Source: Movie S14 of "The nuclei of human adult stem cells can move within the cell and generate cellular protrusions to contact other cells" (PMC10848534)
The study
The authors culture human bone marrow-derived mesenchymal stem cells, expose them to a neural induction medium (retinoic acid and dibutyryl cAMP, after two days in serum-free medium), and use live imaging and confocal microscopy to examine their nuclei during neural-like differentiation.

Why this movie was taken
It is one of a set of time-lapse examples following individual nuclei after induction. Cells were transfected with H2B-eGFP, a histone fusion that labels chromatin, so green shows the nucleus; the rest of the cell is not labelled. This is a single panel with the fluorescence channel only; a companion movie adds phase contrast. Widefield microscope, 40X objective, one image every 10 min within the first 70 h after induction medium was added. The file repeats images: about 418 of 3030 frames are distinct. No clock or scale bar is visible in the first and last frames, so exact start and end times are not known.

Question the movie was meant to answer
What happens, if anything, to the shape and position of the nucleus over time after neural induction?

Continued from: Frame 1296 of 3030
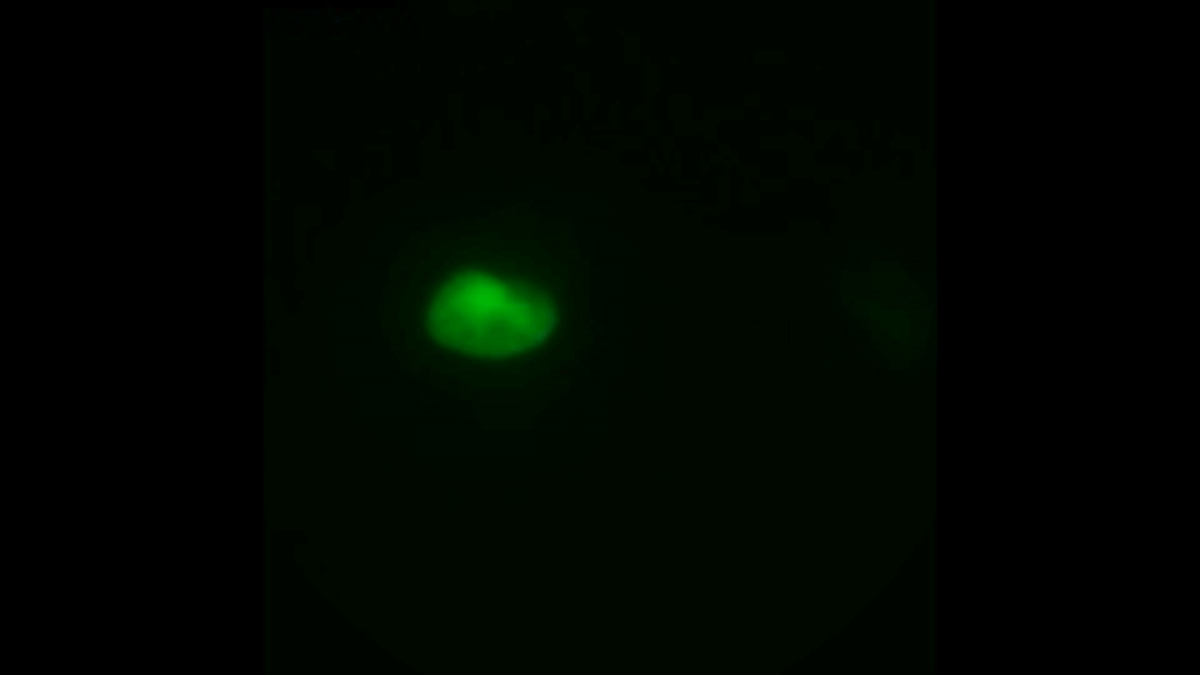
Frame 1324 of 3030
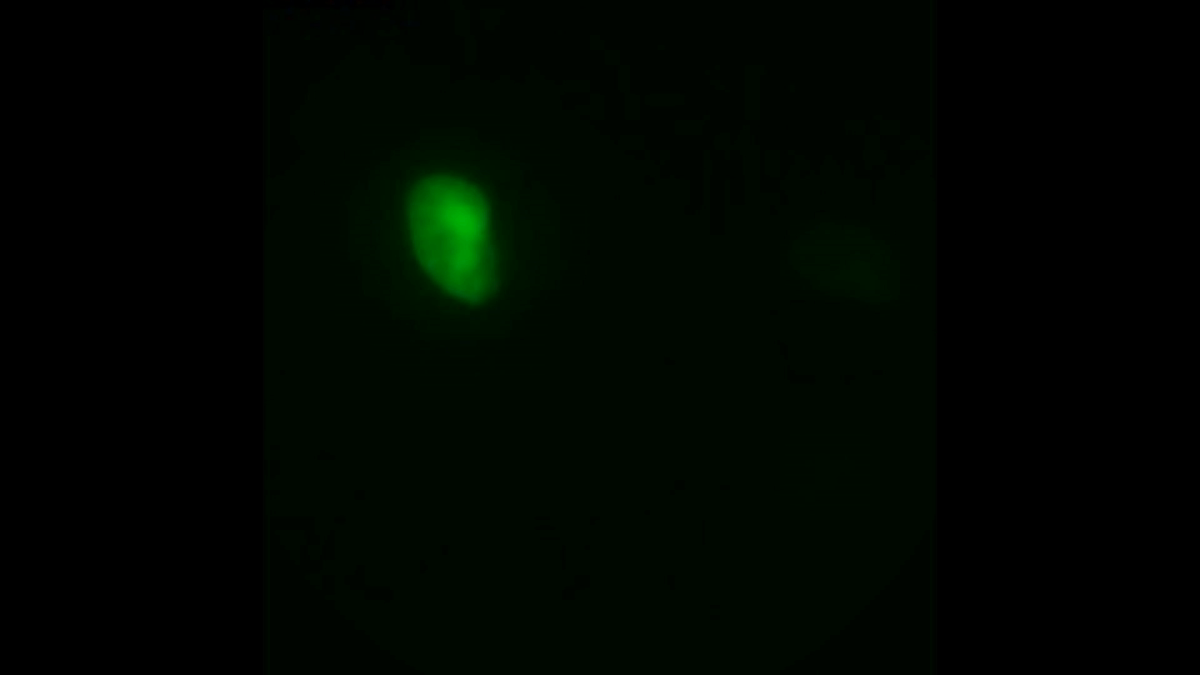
The nucleus continues its burst of turning without a proven rest. Over roughly 40 min, estimated from the distinct images, it turns about 65-70°, first quickly, then with a brief halt, then a smaller step. The notched flank comes round to face the neighbour. In the companion phase-contrast movie the nucleus ends on the other side of the rounded cell body from where the burst began, and pushes out a bulge of the cell surface there; its notched flank faces the granular cytoplasm throughout. The nucleus therefore appears to circle the cytoplasm rather than spin in place. Rapid movement of kidney-shaped nuclei around the cell has been reported in such cultures (PMC9712539). Intermittent engagement of microtubule motors or actomyosin would fit, though rolling of the whole cell remains possible.

The nucleus also moves about 0.6-0.7 of its length, but the neighbour ends up shifted in a broadly similar direction. Their steps do not coincide, so drift is not the whole explanation, and drift cannot explain the rotation.

The notched flank straightens mid-turn, then dips again as the nucleus becomes slightly slimmer and tapered. The broad H2B patch stretches back into two along this flank, with a blurred margin at the narrow end. Such reversibility favours a shifting fold or slight roll over chromatin fusion.

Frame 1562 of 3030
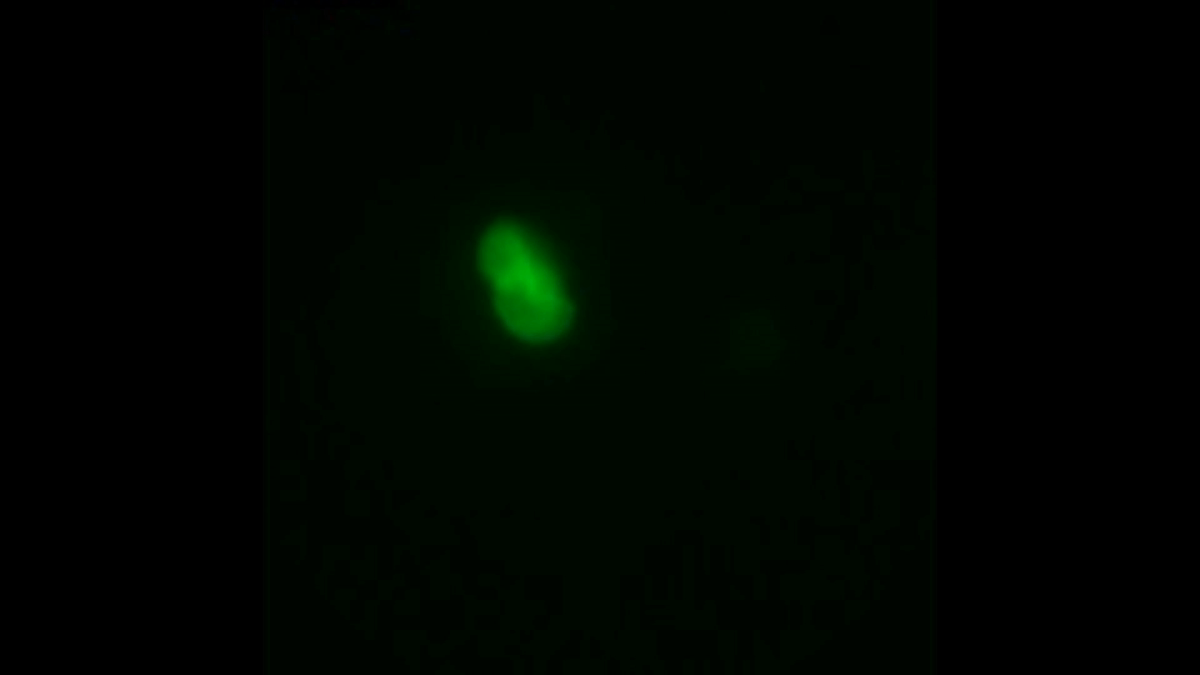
The nucleus bends into a crescent while rocking, then an indentation appears on its opposite flank. Over roughly 5.5 h, estimated from the distinct images, the flank facing the neighbour first hollows as the nucleus turns by about 50-60° over some 3 h. It then swings back about 45° within half an hour, and forward again about 30°. The hollow comes and goes with this motion: it nearly fills in at the far end of the turn, becomes deeply concave and lined by bright H2B on the return swing, and fills in once more as the nucleus tilts forward. A hollow that follows orientation so closely fits a curved plate seen at changing tilt, or a flank pressed unevenly by the cytoplasm it faces in the companion phase-contrast movie.

In about the last hour the nucleus moves over half its length toward the neighbour, which shifts the other way, so drift is not the cause. The hollow flank is now nearly straight and blurred, a sharp notch marks the opposite side, and a bright oblique ridge runs between two lobes. A roll about the long axis would explain both the switch and the blur; a new constriction of the outer flank is also possible. The earlier view that the notch's flank is fixed therefore needs qualifying. Chromatin remains interphase-like and unfragmented.

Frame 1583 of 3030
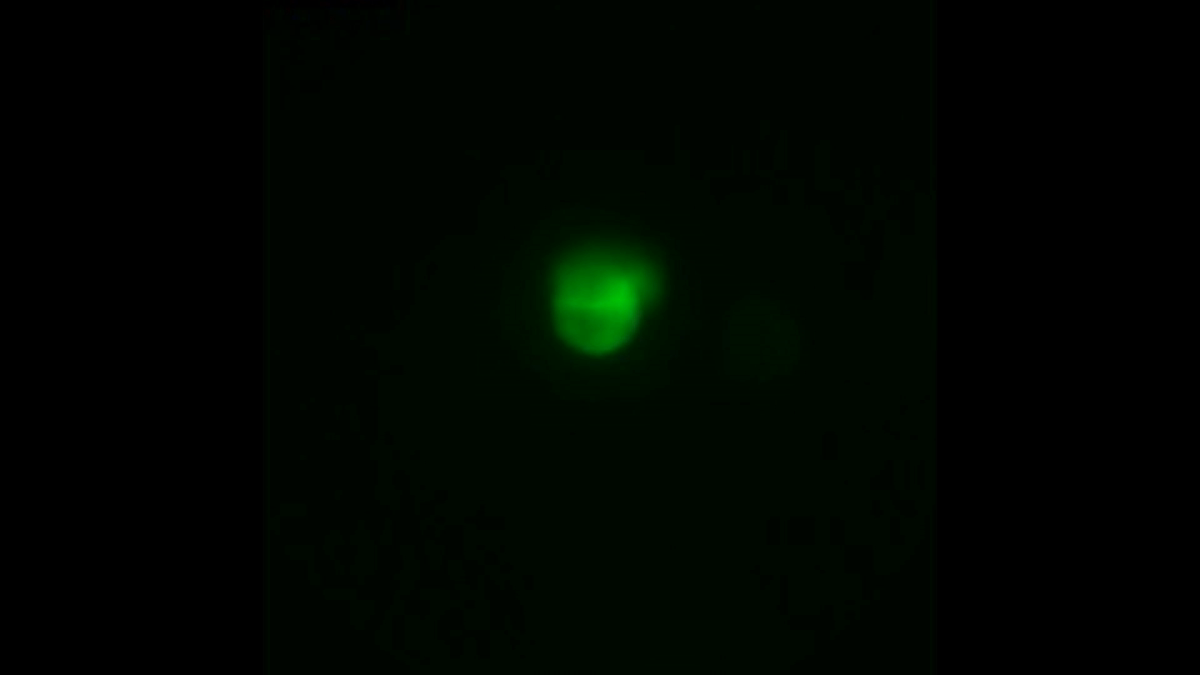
The nucleus folds or tips out of the focal plane while it is carried quickly toward its neighbour. Over roughly 30 min, estimated from the distinct images, its bilobed form shortens, the notch disappears as it becomes a blurred, blunt body, and it then resolves into one sharp rounded lobe and one blurred part. It travels over half its former length while the neighbour hardly shifts, so this is not stage drift.

The oblique H2B ridge turns crosswise and sharpens into a straight crease, brightest near a dim bulge facing the neighbour. The lobes are probably hinged along this crease and lie at different depths, with overlap adding signal. A focus change may contribute, since the neighbour also blurs, but cannot explain the new crease. This resembles the earlier collapse and supports out-of-plane motion in the previous interval.

The setting differs from that collapse, however: in the companion phase-contrast movie the cell is already round and stays so while the nucleus slides around the edge of its cytoplasm. A local cytoskeletal pull, or bending as the nucleus is squeezed past the cytoplasm, is therefore more likely than fresh loss of flattening tension. Chromatin shows no mitotic condensation or apoptotic fragmentation.

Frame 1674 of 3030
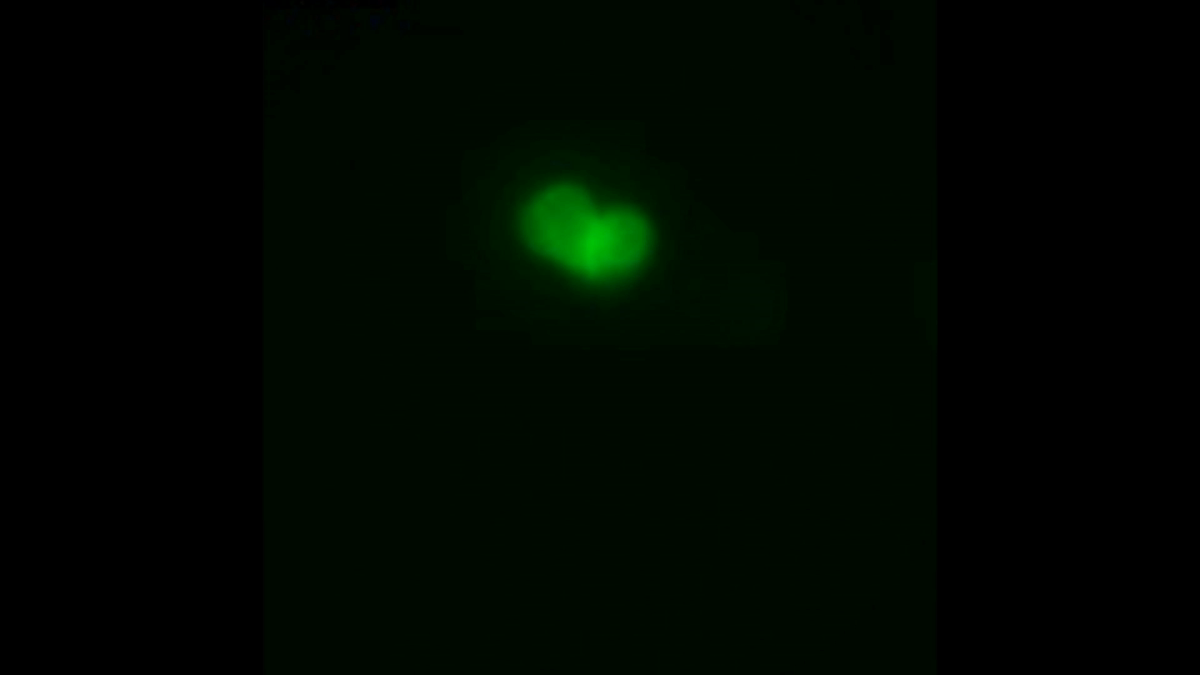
The nucleus unfolds into two unequal lobes joined by a narrow waist, then partly closes up again. Over roughly 2.1 h, estimated from the distinct images, the blurred part comes into focus within about the first 40 min, which supports the earlier idea of lobes hinged at different depths. The nucleus then stretches into a dumbbell with nearly even H2B signal and a deep notch on one side, so the bright crease was probably mostly overlap.

Next it swings about 40-45° in some 20 min and indents on both sides. Finally it swings partly back, shortens and regains a bright crease, with its cleft now on the opposite side. A twist or roll around a flexible waist would explain this, perhaps driven by microtubule motors or a local actomyosin constriction, both unlabelled.

The lobes remain connected and their chromatin uncondensed, so this is not mitosis or completed nuclear splitting. The neighbour shifts partly the same way, making net travel weak evidence for active transport.

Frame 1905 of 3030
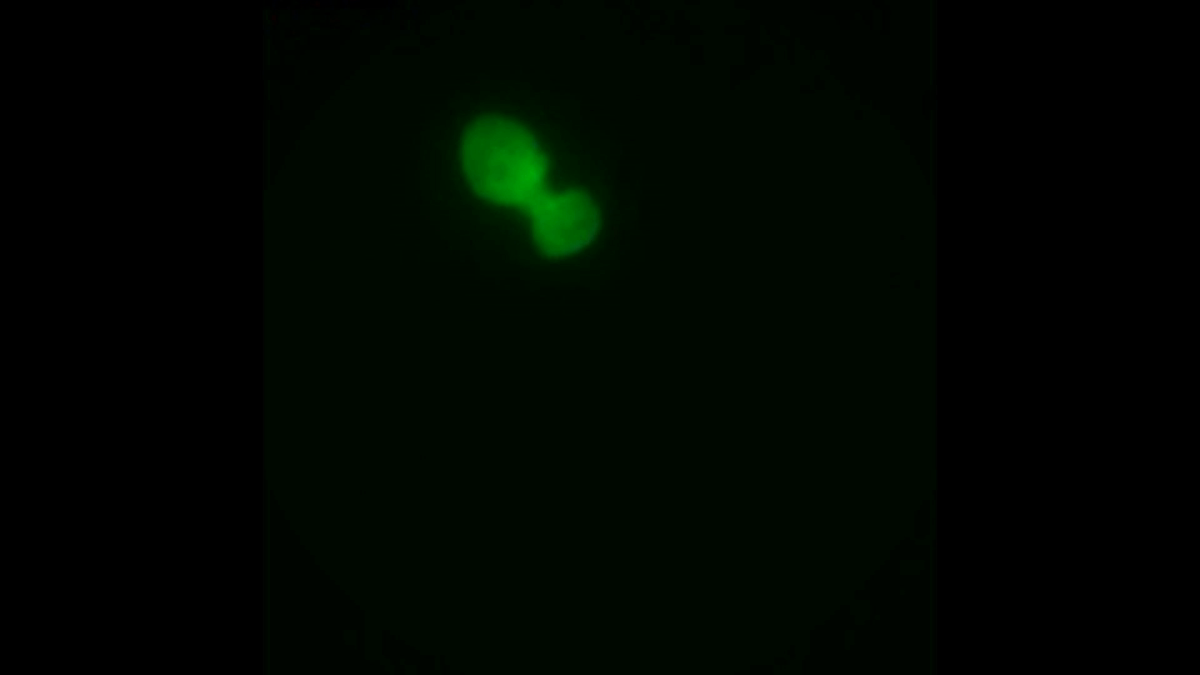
The nucleus unfolds again into a dumbbell, and its one-sided waist becomes a neck pinched from both sides. Over roughly 5.3 h, estimated from the distinct images, the larger lobe is first blurred behind a bright crease. Within about 2 h it comes into focus and the crease becomes a deep one-sided notch, again supporting lobes hinged at different depths. This dumbbell holds for a couple of hours, then indents on both sides as it swings about 20-25° and back. The neck, roughly half the smaller lobe's width, narrows little after the dumbbell opens, so the late change is mainly the second notch and growth of the larger lobe.

A two-sided pinch fits an actomyosin band or microtubules encircling the waist, or lobes pulled apart; neither is labelled. In the companion phase-contrast movie the larger lobe begins to push out a bulge of the cell while the smaller lobe stays inside the rounded body, so the lobes may be held in different compartments. Rolling could also expose the second notch.

H2B remains continuous through the neck and uncondensed, with a probable nucleolus in the larger lobe, so this is neither mitosis nor completed splitting. The neighbour's signal draws together into a small, bright round body and leaves the field before the end, probably because that cell rounded up or died, so the late travel has no drift reference.

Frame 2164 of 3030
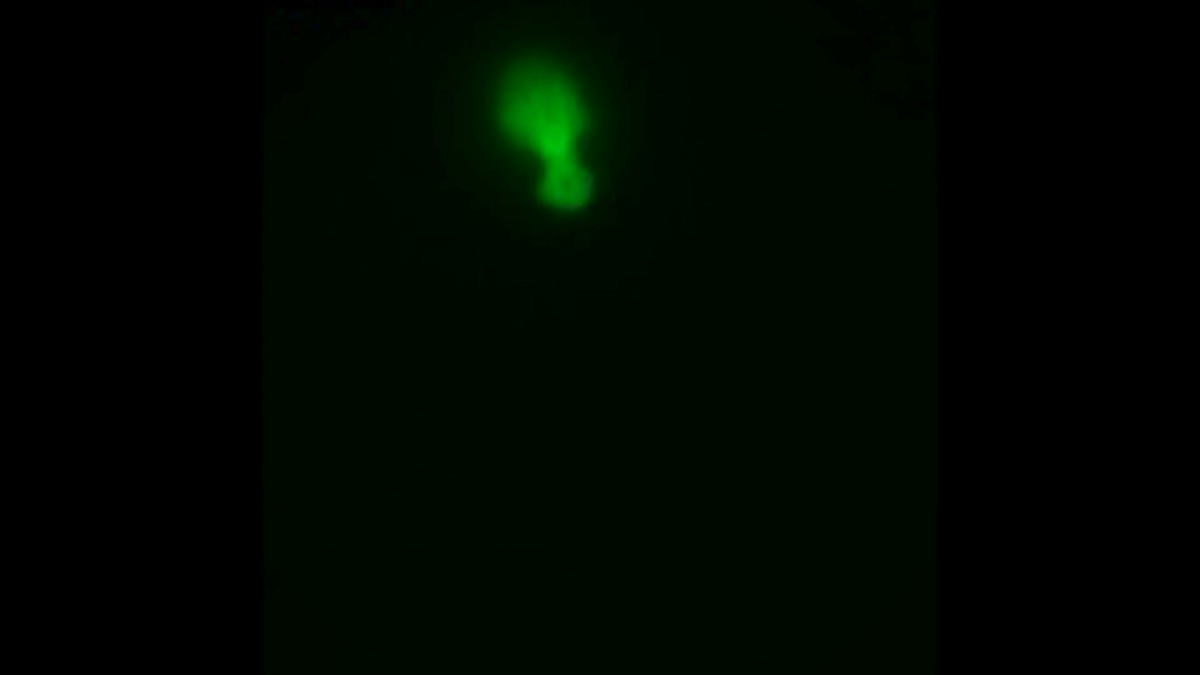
The nucleus keeps its two connected lobes but redistributes its shape: the smaller lobe shrinks, while the larger one tapers like a funnel into the neck. Over roughly 6 h, estimated from the distinct images, it swings about 30° early, partly back, then forward again, so alternating cytoskeletal pulls or whole-cell turning probably continue.

The smaller lobe loses perhaps a third of its projected area but stays fairly sharp. From about the middle the larger lobe blurs, so the two again seem to lie at different depths. Bright H2B streaks then converge on the neck, suggesting envelope wrinkles under tension or chromatin crowded at a constriction. Chromatin may be passing into the larger lobe, but thickening or tilt could also shrink the smaller one.

A chromatin-poor spot appears in the smaller lobe and persists; it is probably a nucleolus, though a through-hole or invagination is possible. The neck has not narrowed further, so the pinch is not progressing to splitting, and chromatin remains unfragmented.

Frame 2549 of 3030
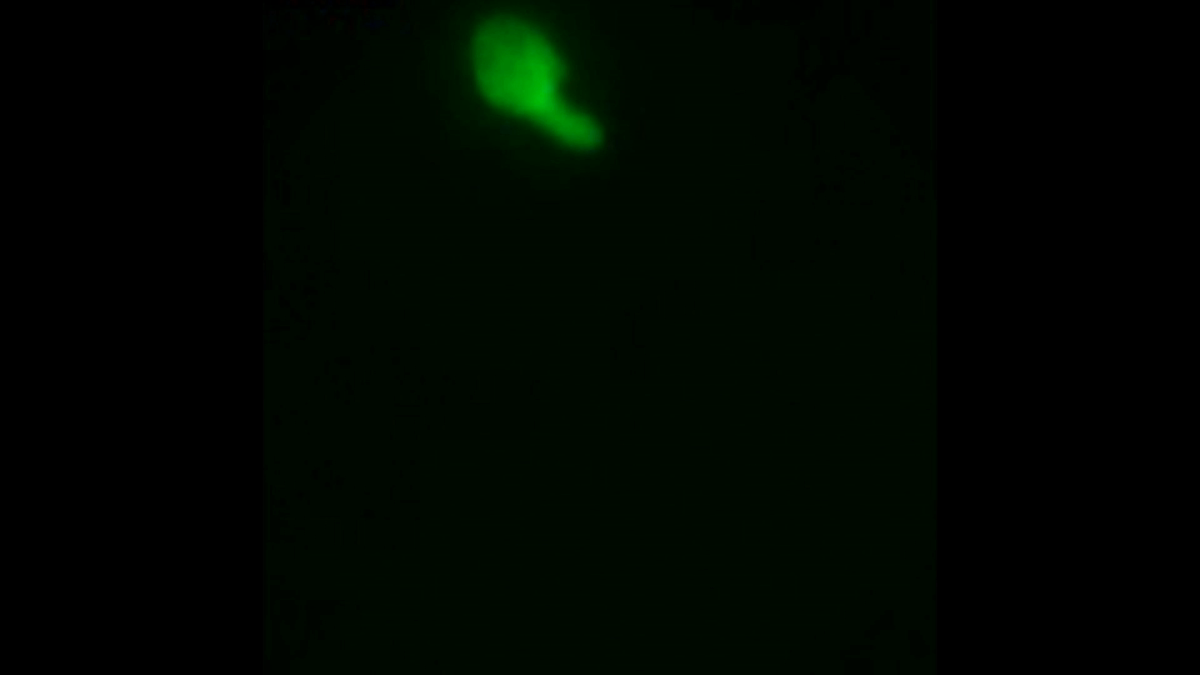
The smaller lobe changes from a rounded knob into a finger, partly back into a knob on a neck, and then into a finger again, so the nucleus stays deformable at this end without splitting. Over roughly 8.9 h, estimated from the distinct images, the whole body turns about 40-45° in the first 3-3.5 h, then swings back by about 20°. As it does so, the hollow beside the neck passes from one flank to the other.

The returning knob and the switching hollow favour a flattened lobe twisting around the neck. The knob does not regain its starting size, though: by the end the smaller lobe covers nearly half the area it had at the start, while the larger lobe covers somewhat more. Passage of chromatin into the larger lobe therefore remains possible alongside twisting. In the companion phase-contrast movie the larger lobe fills a bulge of the cell surface and the finger points into the rounded cell body; lobed nuclei have been seen to raise such transient protrusions before (PMC9712539). Actomyosin or microtubules at that junction could squeeze the neck; none is labelled.

Later the finger blurs while the larger lobe is sharp, then refocuses, so the lobes still seem to be hinged in depth. H2B stays brightest at their junction, consistent with folded envelope or crowded chromatin. The chromatin-poor spot is no longer clear in the finger, so its identity remains unresolved. Chromatin is still continuous and unfragmented.

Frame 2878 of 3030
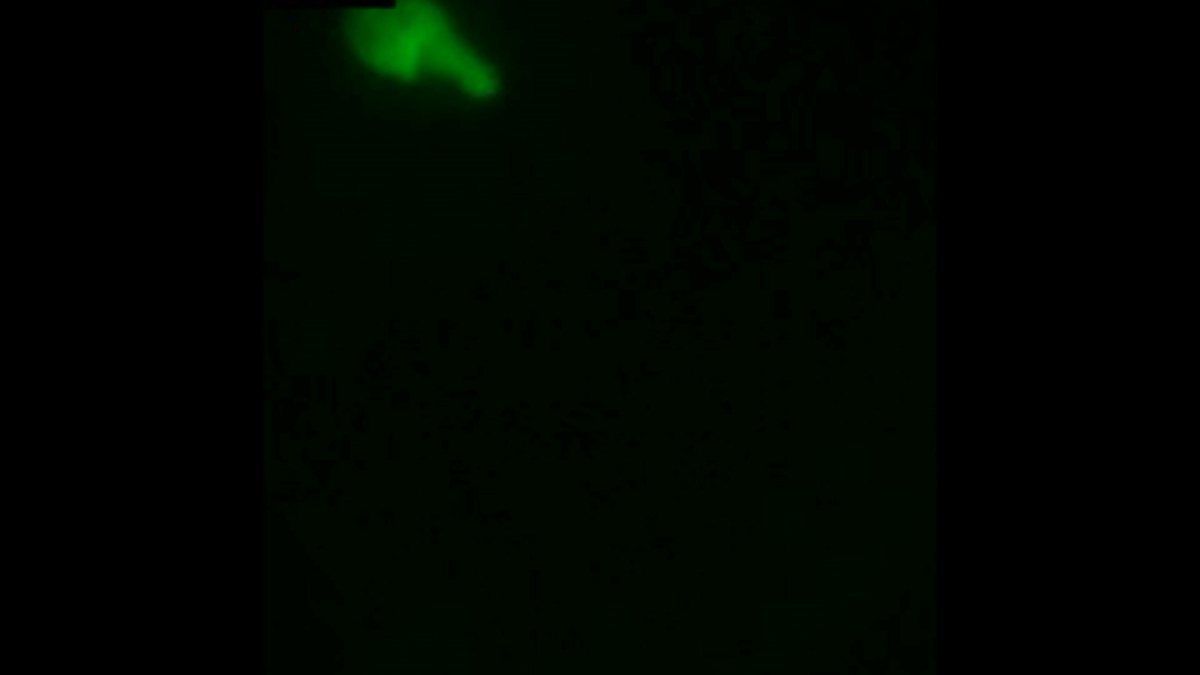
The nucleus refolds around its waist: the narrow neck broadens into a sloping shoulder, and a new cleft cuts into one flank of the larger lobe. Over roughly 7.6 h, estimated from the distinct images, the finger first swings one way and back on a clear neck. Near the middle its base widens and it hooks; a notch then deepens beside it, and a bright H2B crease runs inward from the notch as the larger lobe blurs. Crease, notch and blur together again suggest overlapping parts at different depths, so the apparent widening may be a roll rather than a relaxed constriction. Either way, the nucleus is not progressing to splitting.

After early back-and-forth movement, it travels over half its length, larger lobe leading and finger trailing. In the companion phase-contrast movie the rounded cell body shifts the same way, with the larger lobe in its leading bulge and the finger inside it, so whole-cell movement probably carries the nucleus for much of this. Such cells have been seen to migrate with their largest nuclear lobe at the front (PMC9712539). Stage drift is not excluded. H2B dims overall, perhaps from bleaching or defocus. Chromatin stays continuous and unfragmented, although the field edge now cuts off part of the larger lobe.

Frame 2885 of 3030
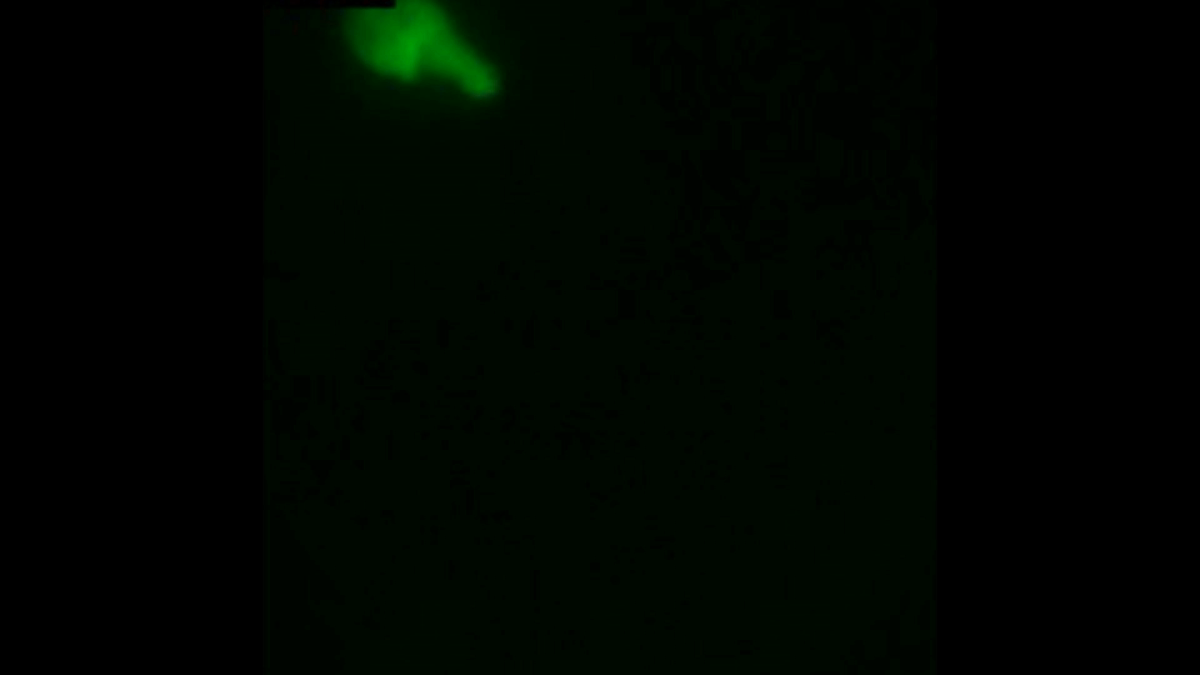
The nucleus shows no resolvable change here. Nearly all of this interval repeats one camera image, so finger, cleft and the bright H2B crease running into the larger lobe look identical because little or no new time is sampled.

The match therefore says nothing about whether the forces on the envelope are balanced or whether the fold is stable; a pause like those reported between earlier movements cannot be claimed. Whether the shoulder reflects a relaxed waist or a roll is still unresolved. The visible chromatin is continuous and unfragmented, but the field edge still hides part of the larger lobe.

